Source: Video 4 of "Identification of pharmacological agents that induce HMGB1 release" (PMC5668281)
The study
The authors build a fluorescent reporter assay in human osteosarcoma U2OS cells to screen for drugs that change where the chromatin-binding protein HMGB1 sits in the cell. The cells stably carry two constructs: a streptavidin hook targeted to the nucleus (Str-NLS3) and HMGB1 fused to a streptavidin-binding peptide and GFP (HMGB1-SBP-GFP). The hook holds the reporter; added biotin competes for streptavidin and unlinks the two.

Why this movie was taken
Videos 3 and 4 are cited together where the paper considers the reporter during mitosis as a physiological state, with no drug mentioned. It is live fluorescence videomicroscopy; green is HMGB1-SBP-GFP, and the hook and DNA are not shown in a separate colour. Single panel, 114 frames. Which of the two videos has biotin is not stated; this one is probably with biotin, but that is unsure. Frame interval, total duration and scale are not given.

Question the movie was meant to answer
Where is the HMGB1 reporter in the cell over time, including if and when cells divide?

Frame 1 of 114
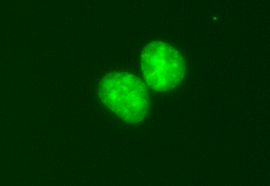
Two neighbouring U2OS cells are in interphase and keep essentially all their visible HMGB1-SBP-GFP inside the nucleus: each nucleus is smooth-edged and filled with reporter, while the surrounding cytoplasm is too dim to outline either cell. HMGB1 is a small, abundant protein that bends DNA through its two HMG boxes. In other work it binds chromatin only briefly, hopping between sites within seconds, and its own nuclear localisation signals return it to the nucleus by import. Here the nuclear streptavidin hook adds a second tether through the SBP tag, which biotin should release. Nuclear retention alone therefore cannot tell us whether biotin is present, since import and chromatin binding could hold the freed reporter there too.

Within each nucleus the reporter is uneven, with brighter patches that probably reflect denser chromatin, locally more hook, or simply greater nuclear thickness. Neither nucleus shows separate condensed chromosomes, so there is no clear sign of mitosis yet. The nuclei lie almost touching, so the cells may be sisters from a recent division, though that is a guess.

Division would be the revealing test. Once the envelope breaks down, nothing confines unbound protein, and the reporter's position will show whether it stays with the chromosomes or spreads through the cell.

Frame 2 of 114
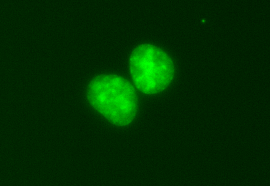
Both cells stay in interphase and keep HMGB1-SBP-GFP in the nucleus, with no reporter appearing in the cytoplasm and no sign of chromosome condensation. The cells have not migrated: both nuclei and the speck outside them moved together by the same amount, so the field shifted.

The brighter patches persist in the same places within each nucleus, including the broad band in one and the separate patches in its neighbour. They are therefore real regional differences rather than noise. If the reporter exchanges as quickly as HMGB1 does in other work, individual molecules probably came and went while the underlying chromatin, hook distribution or nuclear thickness kept the pattern in place. The frame interval is unknown, however, and a hook-bound reporter could simply have stayed put, so this stability does not reveal whether biotin has released it.

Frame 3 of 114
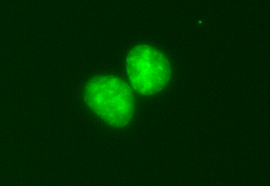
Both cells remain in interphase and still hold HMGB1-SBP-GFP in the nucleus. Neither cytoplasm gains reporter, so any release from the hook has not produced visible export or leakage. Each nucleus keeps its shape, its smooth boundary and its gap from its neighbour, which argues against envelope breakdown or the rounding-up of a cell entering mitosis.

The broad reporter-rich band persists in one nucleus. In the other, the same patches remain but are slightly softer, along with the nuclear edge; that fits a small focus change better than a rearrangement of chromatin, and is the opposite of the sharpening into threads expected if chromosomes were condensing. Steady confinement is what import plus chromatin binding would give, with or without the hook, so the biotin question stays open.

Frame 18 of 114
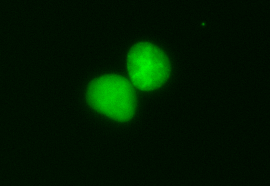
The lower cell appears to release HMGB1-SBP-GFP from its hook, and the reporter spreads evenly through the nucleus. Through frame 14 it sits in the same stable patches, which look sharper again, supporting the earlier focus explanation. The patches are faint at frame 15 and gone by 16, leaving an almost even fill. Patch contrast falls by about half while the nuclear edge stays equally sharp and brightness and area barely change, so the nucleus did not simply leave the focal plane. Prophase is also a poor fit, because condensing chromatin should sharpen a pattern rather than erase it.

Biotin competing the SBP tag off streptavidin is the likely cause, with the hook having drawn reporter into the patches. The neighbour keeps its central band, only starting to soften at 18, but this does not argue against biotin: in other hook-and-release cells the delay after biotin varies from cell to cell, partly through uptake (PMC12708715). The same abrupt loss, one cell at a time, occurs in the paper's Video 2, while patches persist in Video 3. The cytoplasm stays dark, so the freed reporter is still held in the nucleus by import and chromatin binding.

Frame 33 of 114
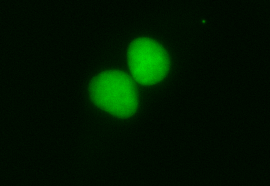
The second cell makes the same switch, in a single step: its HMGB1-SBP-GFP pattern, still strong at frame 18, is gone by 19. Its patch contrast halves to the level of its neighbour, while edge sharpness, brightness and area hardly change, so neither a focus shift nor loss of reporter explains it. Two cells a few frames apart ending in the same even state fits biotin reaching and unhooking each in turn. It also suggests the earlier patches showed mainly where the hook held the reporter, rather than HMGB1's own preference for chromatin. Prophase stays unlikely, because neither nucleus develops condensed chromosomes and both remain enclosed through frame 33.

The freed reporter is still overwhelmingly nuclear, probably through import and chromatin binding. A very faint haze begins to rise around the nuclei, most visible below the lower one, so a small amount may be reaching the cytoplasm. The lower nucleus briefly dents along its outer upper edge, clearest near frame 23, then smooths out, so its boundary deforms without a visible leak.

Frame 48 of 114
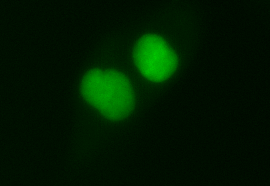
Both cells stay in interphase with HMGB1-SBP-GFP overwhelmingly nuclear, but their nuclei now change shape from frame to frame. Until frame 42 they are almost motionless; from 43 their outlines differ by several times more at each step, and the background rises at the same point. The same break occurs at the same frames in the paper's Video 3, so the interval between images probably lengthened, and a sudden start of nuclear movement should not be inferred.

The lower nucleus develops a shallow waist by frame 45 and a sharp notch on its outer upper edge by 47, near the earlier dent. Its neighbour is dented on its outer side from 45 and flatter there by 48. The gap between them opens and narrows from 43 and is widest at 48. Cytoskeletal forces from migrating or spreading cells probably fold and move the nuclei; neither shows condensed chromosomes.

A faint haze traces elongated cytoplasm, so the haze at frame 33 was probably cytoplasm too, and the cells have not rounded for division. It strengthens, as expected if a little freed reporter reaches the cytoplasm, although focus or exposure may have changed at 43. The lower nucleus dims partly because it spreads. No plume leaves the notch, so rupture is unsupported.

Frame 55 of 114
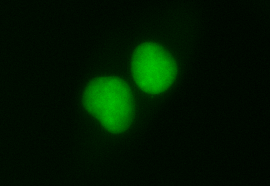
The nuclei stay in interphase and behave as soft, deformable bodies that recover within a few frames. The lower nucleus loses its upper notch by frame 53, though a concavity on its lower outer side remains. Its neighbour is briefly dented on the facing side at frame 50 and smooth again by 51. The two nuclei nearly touch at frame 51 and then separate, so the parting I noted at frame 48 was a fluctuation. Shifting actin, microtubule or motor forces probably push on the envelopes while the lamina and chromatin restore their shape.

HMGB1-SBP-GFP stays nuclear throughout. The lower nucleus brightens again while the cytoplasmic haze weakens slightly, so the earlier dimming was probably a change in thickness or focus rather than net export. Neither nucleus shows condensed chromosomes.

The haze looks like one elongated outline around both nuclei, with no resolved boundary between them. Two closely apposed or overlapping cells would look this way, and the separate times at which the two nuclei lost their hook pattern fit two cells.

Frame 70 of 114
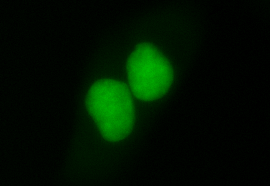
The nuclei remain in interphase and keep being kneaded by forces from outside. The lower nucleus keeps its outer concavity through frame 67, then largely fills it by frame 70. Its neighbour is dented again on the facing side at frame 67, and by frame 70 that side is smooth while a small shoulder appears at its far end. The gap between them narrows, reopens and narrows again, so they jostle without a lasting separation. Microtubule motors or a centrosome between them could press on the facing side, but neither is labelled.

HMGB1-SBP-GFP stays overwhelmingly nuclear through each deformation, with no leak at any dent. The haze beside the nuclei is now roughly three times its share before the hook pattern was lost, though still only about a tenth of nuclear brightness. A small cytoplasmic pool has therefore probably grown after unhooking, by slow leakage or new synthesis; falling background and changed focus make the amount uncertain. The haze still tapers as one spread outline around both nuclei, and neither cell has rounded for mitosis.

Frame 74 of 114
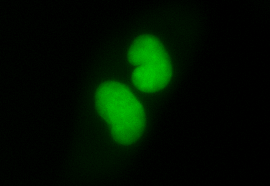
The upper nucleus folds sharply while its envelope keeps HMGB1-SBP-GFP inside. The fold builds from a slight dent on the side facing its neighbour at frame 71 to a waist indented on both sides by 73. By 74 the outer dent has smoothed and the inner one is a deep cleft, making the nucleus kidney-shaped. The long axis and cleft swing the same way between 73 and 74, so the nucleus probably also rotated. The lower nucleus regains its outer concavity, and the gap between the nuclei opens and closes from frame to frame.

Both indentations now open toward the same side of the pair, so a microtubule array or centrosome in each cell may be pushing or pulling there. In other cells, dynein and centrosomes fold the envelope in this way just before it breaks down, but interphase microtubules can do it too. Without condensed chromosomes or a spill of reporter at the cleft, neither mitosis nor rupture is shown. The cytoplasmic haze barely changes.

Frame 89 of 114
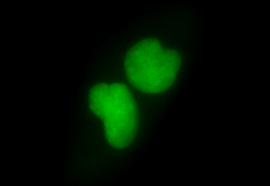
Both nuclei are still being folded from shifting directions, and each dent lasts only a few frames. The upper nucleus has lost its deep cleft by frame 75 and is dented on the opposite side over 76-78; it pushes out a small knob at 79, is pinched on two sides at 81, and carries a sharp outer notch by 89. The lower nucleus keeps its outer concavity, which deepens. A notch at its upper end comes and goes, setting off a lobe at 75, 78, 83 and 89. Several microtubule bundles or a moving centrosome probably press in turn, or the nuclei rotate beneath them; a soft lamina could make them unusually pliable.

Both nuclei have also enlarged by about a third in projected area since frame 42, while their total reporter signal rose rather than thinning out. That fits cells growing through S and G2 and making more reporter, with flattening as a further contribution to area. The upper nucleus's recent dimming as it broadens is probably flattening or focus.

HMGB1-SBP-GFP remains nuclear, with no spill at any fold and no rise in cytoplasmic haze. Neither nucleus shows condensed chromosomes, so mitosis remains unsupported.

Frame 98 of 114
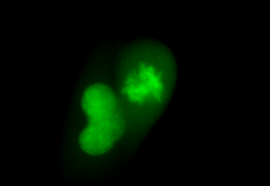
The upper cell enters mitosis, and its HMGB1-SBP-GFP splits between chromosomes and cytoplasm. Its nucleus loses the notch and is nearly round by frame 93. Condensing chromatin shows as small bright spots at 95 and a coarse mottle at 97, with the reporter still enclosed. By 98 the envelope has broken down: reporter coats a ragged cluster of chromosomes with projecting arms, probably prometaphase, while an unbound pool fills the cytoplasm at about a third of the chromosomes' brightness. The far end of the cell pulls in and rounds as its adhesions presumably loosen.

The size of that pool fits the earlier unhooking. In the paper's Video 3, where the nuclear pattern never disappears, dividing cells keep the reporter far more tightly on their chromosomes and the cytoplasm stays under a tenth as bright. What remains on the chromosomes here is probably bound through the HMG boxes; earlier work found that HMGB proteins seem excluded from mitotic chromosomes after fixation (cited in PMC5156526).

The released reporter stops at a boundary beside the lower nucleus, which stays folded, enclosed and in interphase. These are therefore two overlapping or closely apposed cells on separate cycles. The folding may have preceded mitosis, but it is equally strong in the cell that has not divided.

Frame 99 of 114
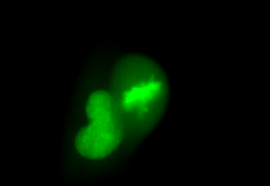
The upper cell gathers its chromosomes into a metaphase plate, and HMGB1-SBP-GFP stays on them. The ragged cluster of frame 98 is now a compact bar seen nearly edge-on, with a fainter tuft trailing on one side and a thin projection on the other. These are probably chromosome arms or chromosomes still congressing, so late prometaphase fits best. Kinetochore microtubules presumably do the aligning, with a spindle lying across the bar, though neither is labelled.

The bar outshines the earlier cluster, but tighter packing and an edge-on view stack more chromatin along the line of sight, so this need not mean stronger HMGB1 binding. The cytoplasmic pool persists and brightens slightly as the cell shortens and rounds, probably because it thickens. The reporter therefore remains divided between chromosomes and cytoplasm, as expected if most of it is free of the hook and binds chromatin only through HMGB1 itself.

The neighbour's nucleus stays enclosed and uncondensed, while its outer cleft sharpens and its upper lobe narrows, perhaps pressed by the rounding cell.

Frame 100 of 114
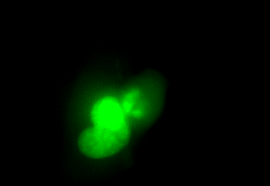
The mitotic cell loses its single plate within one frame, and its chromosomes are redistributed faster than the sampling can follow. In its place are two softer HMGB1-SBP-GFP masses, one elongated and one small, close to the neighbour. An intensely bright, rounded mass now overlaps the neighbour's upper lobe.

Probably anaphase occurred in between and one chromosome set moved over that lobe; the two masses would then be the other set, or stragglers from the incomplete alignment at frame 99. The mitotic cell's visible body shrinks and dims while haze grows around the bright mass, as if part of the cell now lies over its neighbour. But no paired separating sets or cleavage furrow are visible. The plate may instead have broken up or tilted, or the neighbour's lobe may simply have folded and thickened.

The reporter still marks compact chromatin. The dimmer cytoplasm does not establish re-import, since cell thickness and focus also changed. The neighbour's lower lobe remains uncondensed and enclosed.

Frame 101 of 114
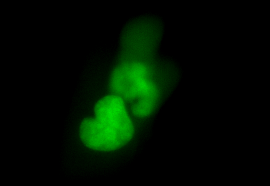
The dividing cell has probably left mitosis and is rebuilding nuclei, with HMGB1-SBP-GFP concentrated in them. The compact chromosome masses of frame 100 are replaced by one broader, dimmer, hook-shaped body with smooth edges, as expected if chromosomes decondense and envelopes re-form. Its brightest ridge lies where an upper lobe meets a curved lower one, so it may be two daughter nuclei overlapping. A single misshapen nucleus after failed segregation or mitotic slippage would look similar, and no separating sets or furrow have been seen.

The cytoplasm now extends into two dim arms, perhaps two respreading daughters. The longer arm still holds clear reporter, so nuclear import is probably incomplete, although that arm may simply be thicker.

The neighbour's upper lobe loses the intense mass and shows ordinary interphase texture beneath. This favours material from the mitotic cell having lain over it, rather than the lobe folding, as I allowed at frame 100. The neighbour's nucleus remains enclosed, notched and uncondensed.

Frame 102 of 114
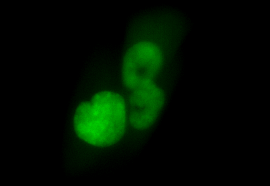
The cell has completed nuclear division: the hook-shaped body of frame 101 resolves into two similar-sized daughter nuclei that still touch or overlap slightly. This supports the overlapping-daughters reading and makes mitotic slippage into one nucleus unlikely, although anaphase fell between frames. No boundary between daughter cytoplasms is visible, so cytokinesis remains unproven.

Each daughter nucleus curves around a dark centre that holds little HMGB1-SBP-GFP. Chromosomes drawn toward a spindle pole may have left a ring with a gap near the centrosome as the envelope re-forms. In other cancer lines, ring-shaped nuclei enclose a void containing cytoplasm (PMC10822581). A re-forming nucleolus that excludes reporter could look similar, but the parent nuclei were filled evenly after the hook pattern disappeared, with no comparable nucleolar holes. The smooth, even chromatin suggests further decondensation.

The cytoplasm dims clearly, especially in the longer arm, probably through nuclear import and thinning as the cell respreads. The daughter nuclei do not brighten in return, perhaps because they are expanding and flattening, so import is not measured directly. The neighbour stays in interphase, and its nucleus rounds up as its notch becomes shallower.

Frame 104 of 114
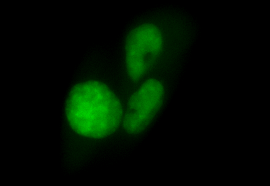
The two daughter nuclei come fully apart by frame 103 and move further away from each other by 104, with no strand of HMGB1-SBP-GFP between them, so no chromatin bridge is visible. The respreading cytoskeleton probably pulls them apart and stretches them: the upper nucleus tapers toward its sister and the lower one becomes a narrow oval. Each keeps its reporter-poor hole or slot, now near opposite flanks. That fits a closing ring around the former spindle pole, although a nucleolus remains possible. The cytoplasm dims further in the upper arm, consistent with continued import or thinning, but still shows no furrow or boundary that would establish cytokinesis.

The neighbour loses its notch by frame 103 and becomes nearly round, while its reporter turns patchier and then more finely mottled. The first cell rounded and mottled similarly before its envelope broke down, so this may be early prophase. However, chromosomes are not distinct, the reporter is still enclosed, and release from the divided cell's pressure or a focus change could explain it.

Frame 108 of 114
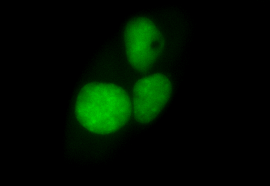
The daughter nuclei are taking HMGB1-SBP-GFP back from the cytoplasm as they settle into early-G1 shapes. Between 104 and 108 each gains total reporter, about 7% in the upper and nearly 20% in the lower, while cytoplasm beside the upper one falls by about a third. This supports nuclear import rather than thinning alone. Together they reach about the signal their mother nucleus held just before its envelope broke down. Their projected areas change little, so this is filling and reshaping rather than clear growth: the lower daughter widens from a narrow oval into a broad bean, and its slot fades by frame 106; the upper one fills out its taper. The upper daughter's hole becomes round and sharply bounded, with a clearer rim on its outer side. It could be a persistent gap from the chromosome ring or a nucleolus; the lower slot's loss suits a closing ring, though a focus change could hide it. The sisters nearly touch again by frame 107, so their separation was not steady.

The neighbour's nucleus is dented toward the daughters at 105 and 107, then rounder at 108. It stays enclosed and finely mottled, with more texture than before the first cell's division but less than at 104. Early prophase remains possible; without resolved chromosomes it is unproven.

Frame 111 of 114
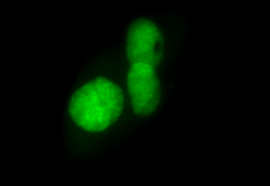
The neighbour is probably approaching mitosis. Its nucleus folds into a deep notch on its upper side at frame 109, opens again to a small bump by 110, and is nearly round, slightly more compact and brighter at 111. HMGB1-SBP-GFP then lies in coarse streaks and clumps separated by darker gaps, much like the first cell's mottle just before envelope breakdown. This strengthens the prophase reading, with chromatin condensing and carrying bound reporter. However, no separate chromosomes resolve, the cytoplasm gains no reporter, and recovery from the fold or a focus change could also sharpen the texture.

The daughter nuclei touch by 110 and overlap by 111, where the brighter zone at their junction is probably their signals adding through depth rather than fusion. The lower daughter swings its long axis and narrows, so the cytoskeleton is still moving these soft nuclei. The upper daughter keeps its reporter-poor hole, now a slit near its edge, so its nature stays open.

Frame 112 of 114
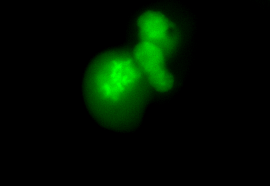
The neighbour enters mitosis: its envelope breaks down between frames, and HMGB1-SBP-GFP divides between condensed chromosomes and cytoplasm. The coarse mottle of frame 111 becomes a ragged cluster of bright, short chromosome segments with projecting arms, not yet a plate, so prometaphase fits. Unbound reporter fills a now largely rounded cell, with one side still indented.

This repeats the first cell's split about 14 frames later, again with cytoplasm at roughly a third of the chromosomes' brightness, so partial chromosome retention is reproducible here. Both cells lost their hook pattern early, and both now release a large cytoplasmic pool, unlike the dividing cells of Video 3. This fits biotin-freed reporter held on chromosomes mainly through its HMG boxes, although some residual hook binding cannot be excluded. In both cells, repeated nuclear folding came before division.

The daughter nuclei keep their reporter enclosed beside this spill. The lower one narrows into a waist with a small end lobe, perhaps squeezed by the rounding cell; the upper one keeps its hole within a dimmer flank, probably tilted or folded.

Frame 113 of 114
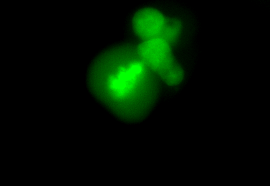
The second cell brings its chromosomes together into a metaphase-like plate. HMGB1-SBP-GFP follows them, so the loose cluster of frame 112 becomes a thick, much brighter bar beside a persistent cytoplasmic pool. One flank is still knobbly and a dimmer fringe lies on the other, probably arms or chromosomes still aligning, so late prometaphase fits best. Kinetochore microtubules presumably drive this, on an unlabelled spindle lying across the bar. The cell also loses most of its side indentation as it rounds further, though one end still tapers.

The first cell made the same cluster-to-plate step in one frame, so both progress at a similar pace. Tighter packing and an edge-on view could explain the brightening without stronger HMGB1 binding. The cytoplasmic pool does not shrink as the plate forms, so the reporter is not being gathered wholesale onto the chromosomes.

The daughter nuclei keep their reporter enclosed. The lower one's waist smooths into a taper, while the upper one folds into a round lobe and a dim flank, with its reporter-poor gap between them near the notch.

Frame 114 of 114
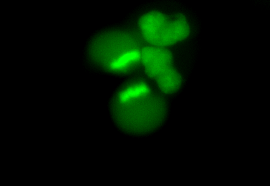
The second cell segregates its chromosomes and pinches in two. The single bar of frame 113 becomes two thinner, parallel bars, still compact and coated with HMGB1-SBP-GFP, so this is late anaphase or early telophase. Spindle forces presumably separated the sets between frames. The cytoplasm forms two rounded halves, with a deep, dark cleft between them, as a contractile ring would produce. Faint haze remains on the side facing the first cell's daughters, so complete separation is unproven. This captures the stage missed in the first cell, which also lost its plate within one frame.

Unbound reporter still fills both halves, with no sign yet of rebuilt nuclei or re-import. Both halves thus inherit chromosome-bound and free reporter.

The first cell's daughters keep theirs nuclear. The upper nucleus broadens as its dim flank brightens, leaving the reporter-poor gap at a notch, while the lower one's waist returns; both remain pliable.

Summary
Two neighbouring U2OS cells hold HMGB1-SBP-GFP in their interphase nuclei, at first in stable patches. The lower nucleus loses its patches by frame 16 and the upper one in a single step at 18–19, without losing brightness or edge sharpness. This is probably biotin unhooking the reporter, which import and chromatin binding then keep nuclear, apart from a small, slowly rising cytoplasmic haze. From frame 43 the nuclei appear to fold and recover repeatedly, but the interval between images probably lengthened there. They also enlarge by about a third. The upper nucleus rounds by 93 and becomes mottled at 95–97. By 98 its envelope has broken down, leaving some reporter on the chromosomes and the rest in the cytoplasm. A plate forms at 99, and anaphase passes unseen. Two daughter nuclei are recognisable by 102, separate by 103, and together regain about the mother nucleus's signal by 108. The neighbour repeats the sequence about 14 frames later: coarse mottle at 111, prometaphase at 112, a plate at 113, and separated chromosome sets with a deep cleft at 114.

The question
The movie answers where the reporter goes. It stays overwhelmingly nuclear in interphase. When each cell divides, it splits between chromosomes and a cytoplasmic pool about a third as bright (98–99 and 112–114), then returns to the first cell's daughter nuclei. The second cell ends before its nuclei rebuild, so return is seen once, and the first cell's anaphase and cytokinesis are unresolved. The early pattern loss makes biotin likely: the paper's Video 2 shows the same abrupt loss, one cell at a time, whereas in Video 3 the patches persist and dividing cells keep the cytoplasm under a tenth as bright as the chromosomes. The hook therefore probably strengthens chromosome retention, while HMG-box binding accounts for much of what remains here. The conditions of those movies are not stated, so this is an inference. No rate can be given, because the frame interval is unknown and probably changes.

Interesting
1. Both nuclei fold deeply and transiently without visible leakage, then round up before envelope breakdown. Nuclei in Video 3 also fold, so this is not peculiar to the released reporter. It could reflect a soft lamina pushed by microtubules, with that force balance changing at prophase. The folding is certain, its cause a guess. Image lamin, tubulin and centrosomes, and depolymerise microtubules or inhibit dynein.

2. The first cell's daughter nuclei form with reporter-poor holes (102–104). The lower one closes by 106, while the upper leaves a gap or notch to the end. These may be chromosome rings closing around spindle poles, or nucleoli; the parent nuclei showed no comparable holes once evenly filled, which favours the ring. I am moderately confident. Label centrosomes, envelope and a nucleolar protein in three dimensions.

3. At 114 both chromosome sets lie near the cleft, with most cytoplasm beyond them. One cell in Video 3 looks similar just after its sets separate. The furrow may have deepened before the spindle elongated much, or the sets may have moved back toward the division site. The position is clear; the cause is uncertain. Image tubulin and myosin II at shorter intervals in many cells.

